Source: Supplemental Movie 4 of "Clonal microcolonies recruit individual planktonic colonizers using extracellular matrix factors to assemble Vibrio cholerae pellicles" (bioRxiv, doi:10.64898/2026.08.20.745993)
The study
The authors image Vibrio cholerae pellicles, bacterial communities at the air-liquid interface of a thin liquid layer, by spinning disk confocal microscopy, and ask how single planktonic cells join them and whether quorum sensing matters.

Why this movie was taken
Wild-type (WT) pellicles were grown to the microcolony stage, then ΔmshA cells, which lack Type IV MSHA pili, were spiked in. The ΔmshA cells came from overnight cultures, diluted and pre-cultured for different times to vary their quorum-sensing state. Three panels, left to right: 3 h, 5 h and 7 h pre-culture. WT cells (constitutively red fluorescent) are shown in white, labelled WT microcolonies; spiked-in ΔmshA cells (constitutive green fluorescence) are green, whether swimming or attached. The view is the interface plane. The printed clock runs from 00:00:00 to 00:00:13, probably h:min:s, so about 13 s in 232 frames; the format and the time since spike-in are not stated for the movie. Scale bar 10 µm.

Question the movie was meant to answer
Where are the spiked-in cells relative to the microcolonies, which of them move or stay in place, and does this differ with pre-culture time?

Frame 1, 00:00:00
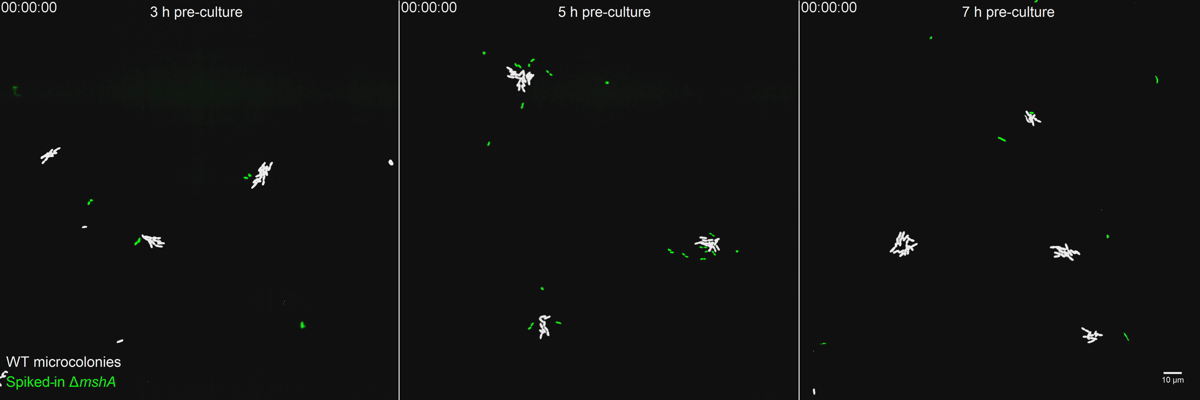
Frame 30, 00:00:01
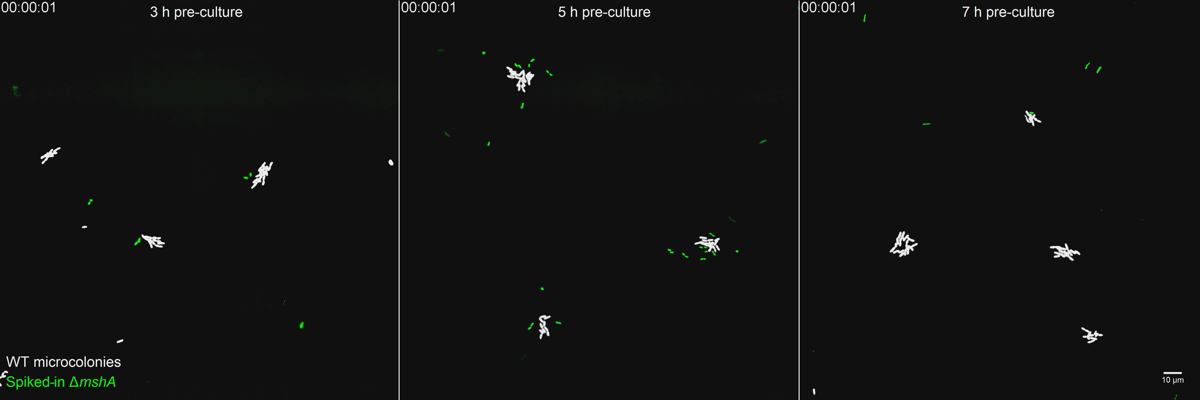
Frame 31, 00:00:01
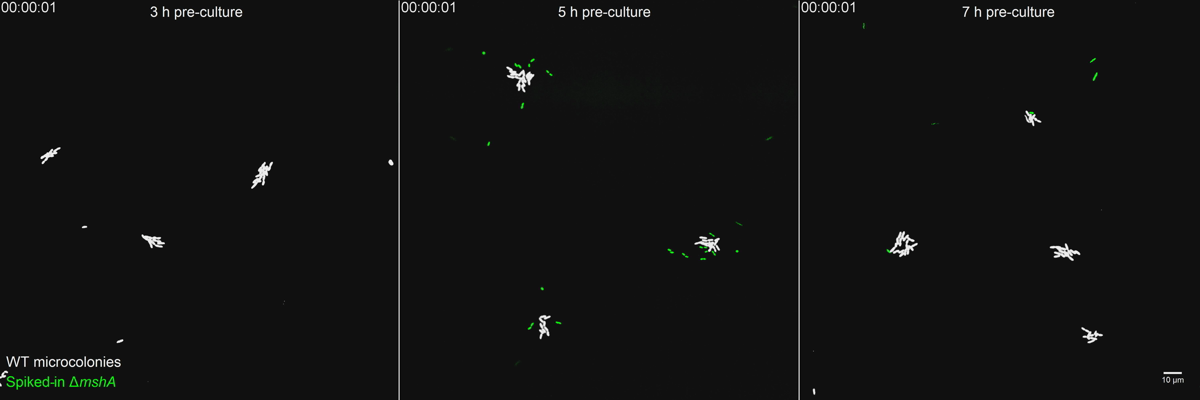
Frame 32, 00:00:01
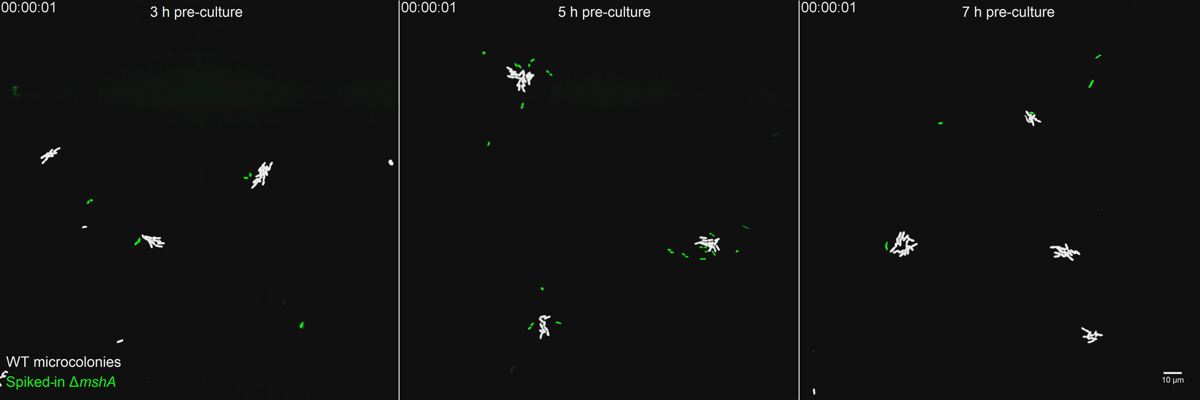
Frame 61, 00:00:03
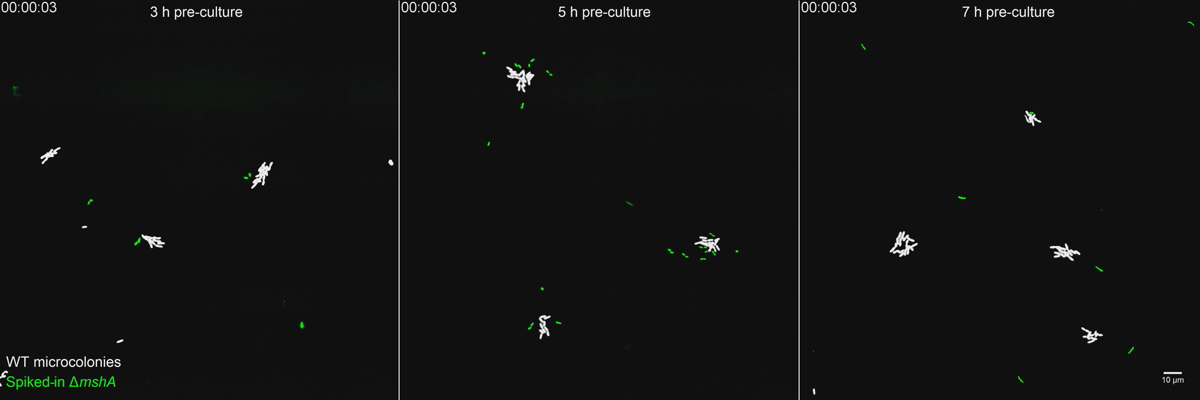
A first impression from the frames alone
5 h residents form a loose halo around WT microcolonies, several without visible contact. Frames show many ΔmshA cells staying within about 0.2 µm for 13 s around every cluster. Several sit up to about 10-15 µm from the nearest visible WT cell, and the halo is uneven (beside the right-hand cluster it lies mostly along the lower-left side). Lacking MSHA pili, they must be held by something else. Inference: the cluster may condition the nearby interface with shed polysaccharide or adhesin, making an unseen sticky zone wider than the cells. Alternatives are growth in place from a founder, or WT cells and matrix just out of plane.

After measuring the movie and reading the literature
Non-touching cells ring established colonies: paper's own result
In one field, 17 of 18 cholera bacteria lacking their attachment pili that stayed in place sat within about 16 µm of one of three established colonies, 13 of them with no visible contact, and the source paper already measures this pattern and explains it by sticky proteins the colonies release.

This movie shows where cells sit, not what holds them; the cause comes from the paper's experiments, and I found no image of adhesin around these colonies.

Vibrio cholerae lacking MSHA pili should hold poorly to an air-liquid interface. In the 5 h panel 18 spiked-in objects nevertheless stay put for the whole 13 s clip, with positional scatter of 0.02-0.16 µm, while swimmers pass through. By centroid 17 of 18 lie within about 16 µm of a wild-type microcolony; one is 36 µm away. Thirteen of 18 show a gap above 3 µm and four or five above 10 µm. Shifting the whole pattern while keeping its clumping gives p = 0.002, and swimmers show no matching enrichment. The observation holds for this field and its three clusters. The lower-left bias can be seen but is not significant in any cluster. Confinement is not absolute: at 3 h, 3 of 6 residents sit 34-85 µm from a microcolony, although the group is still closer than shifted patterns (p = 0.025). At 7 h there is one resident.

The reader's inference of a sticky zone wider than the colony is the paper's central claim. The authors report that ΔmshA single cells gather beside microcolonies, with density falling over 3-fold from 5 to 30 µm (Fig 1F). Attachment needs the polysaccharide VPS and Bap1 or RbmC; supplied adhesin rescues cells lacking adhesin but not cells lacking VPS (Fig 2; Fig S2). In Movie S2 I measure a near-colony excess with BSA and a roughly flat profile with added Bap1 by the later frames, though an excess persists earlier. Fig 3C marks lone attached cells in this very experiment, the analysis counts static cells within about 30 µm of a colony, and Fig 4G draws the adhesin gradient.

One correction: the released conditioner is protein adhesin. In the authors' model VPS is carried by the arriving cell.

Growth in place is opposed by two-colour profiles (Fig S1C), though doublets and triplets are common. Hidden wild-type cells are opposed only weakly by the lack of a mean red excess. Movie S1 was too coarse to serve as a wild-type control.

Absalon and colleagues had already described Bap1 as a communal conditioning film recruiting bystander cells on solid surfaces (PMC3161981). The finding is real but already observed, plotted and explained in the source paper; nothing of substance is left as new, so I score it low.

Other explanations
Growth in place from a founder: about 4%. Against: red and green ΔmshA cells both occur around red and around green colonies (Fig S1C), and half of attached objects are singles (Fig S3B). For: the rest are doublets or triplets, so local division may add some neighbours. Whether this movie was also taken at 30 min is not stated.
Hidden WT cells just out of plane: about 8%. Against: ring means show no red excess beyond 3 µm (16.0-16.1 against 16.0) and the paper uses maximum projections for the colonies in its counts. Weak, because the display is processed; single ring pixels reach 49 (3-6 µm) and 37 (6-12 µm), source not identified.
Swimmers concentrated near clusters: about 2%. Against: no enrichment in the 5 h panel.
Chance placement: about 1%; shift test p = 0.002, one field.
Display artefact: the overlay hides WT movement but would not create stationary green cells beside moving ones.

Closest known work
Source preprint 10.64898/2026.08.20.745993 (opened): same strains, assay, pattern and explanation. Left as new: nothing of substance; only gap distances for 18 objects in one clip.
PMC3161981, Absalon 2011 (opened, passages), nearest earlier paper: Bap1 as a communal conditioning film; purified Bap1 raises adhesion of bystander cells and the authors envision biofilms conditioning surrounding surfaces. Differs: solid surface, purified protein, no distance profile in the passages read, and Bap1 also helped ΔvpsL cells, unlike the pellicle.
PMC6029103 (opened, passages): planktonic P. aeruginosa attach according to Psl production; analogous polysaccharide role, other species.
PMC10102183 (not opened, abstract): Bap1/RbmC bind VPS and surfaces.
PMC9561665 (not opened, abstract): RbmC/Bap1 and pellicle localisation at the interface.

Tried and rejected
Uneven halo: 0 of 3 clusters significant. Swimmer trapping: no enrichment at 5 h. The 3 h 'mobile' detections within 5 µm (94%) look like one near-cluster cell wobbling or flickering, not swimmers. White threshold 50 set aside. Faint hidden WT: no mean red excess beyond 3 µm. Arrivals or departures among 5 h residents: none in 13 s. WT negative control in Movie S1: too coarse to measure. Resident jitter was not compared with Fig S4 path lengths, a different measure.

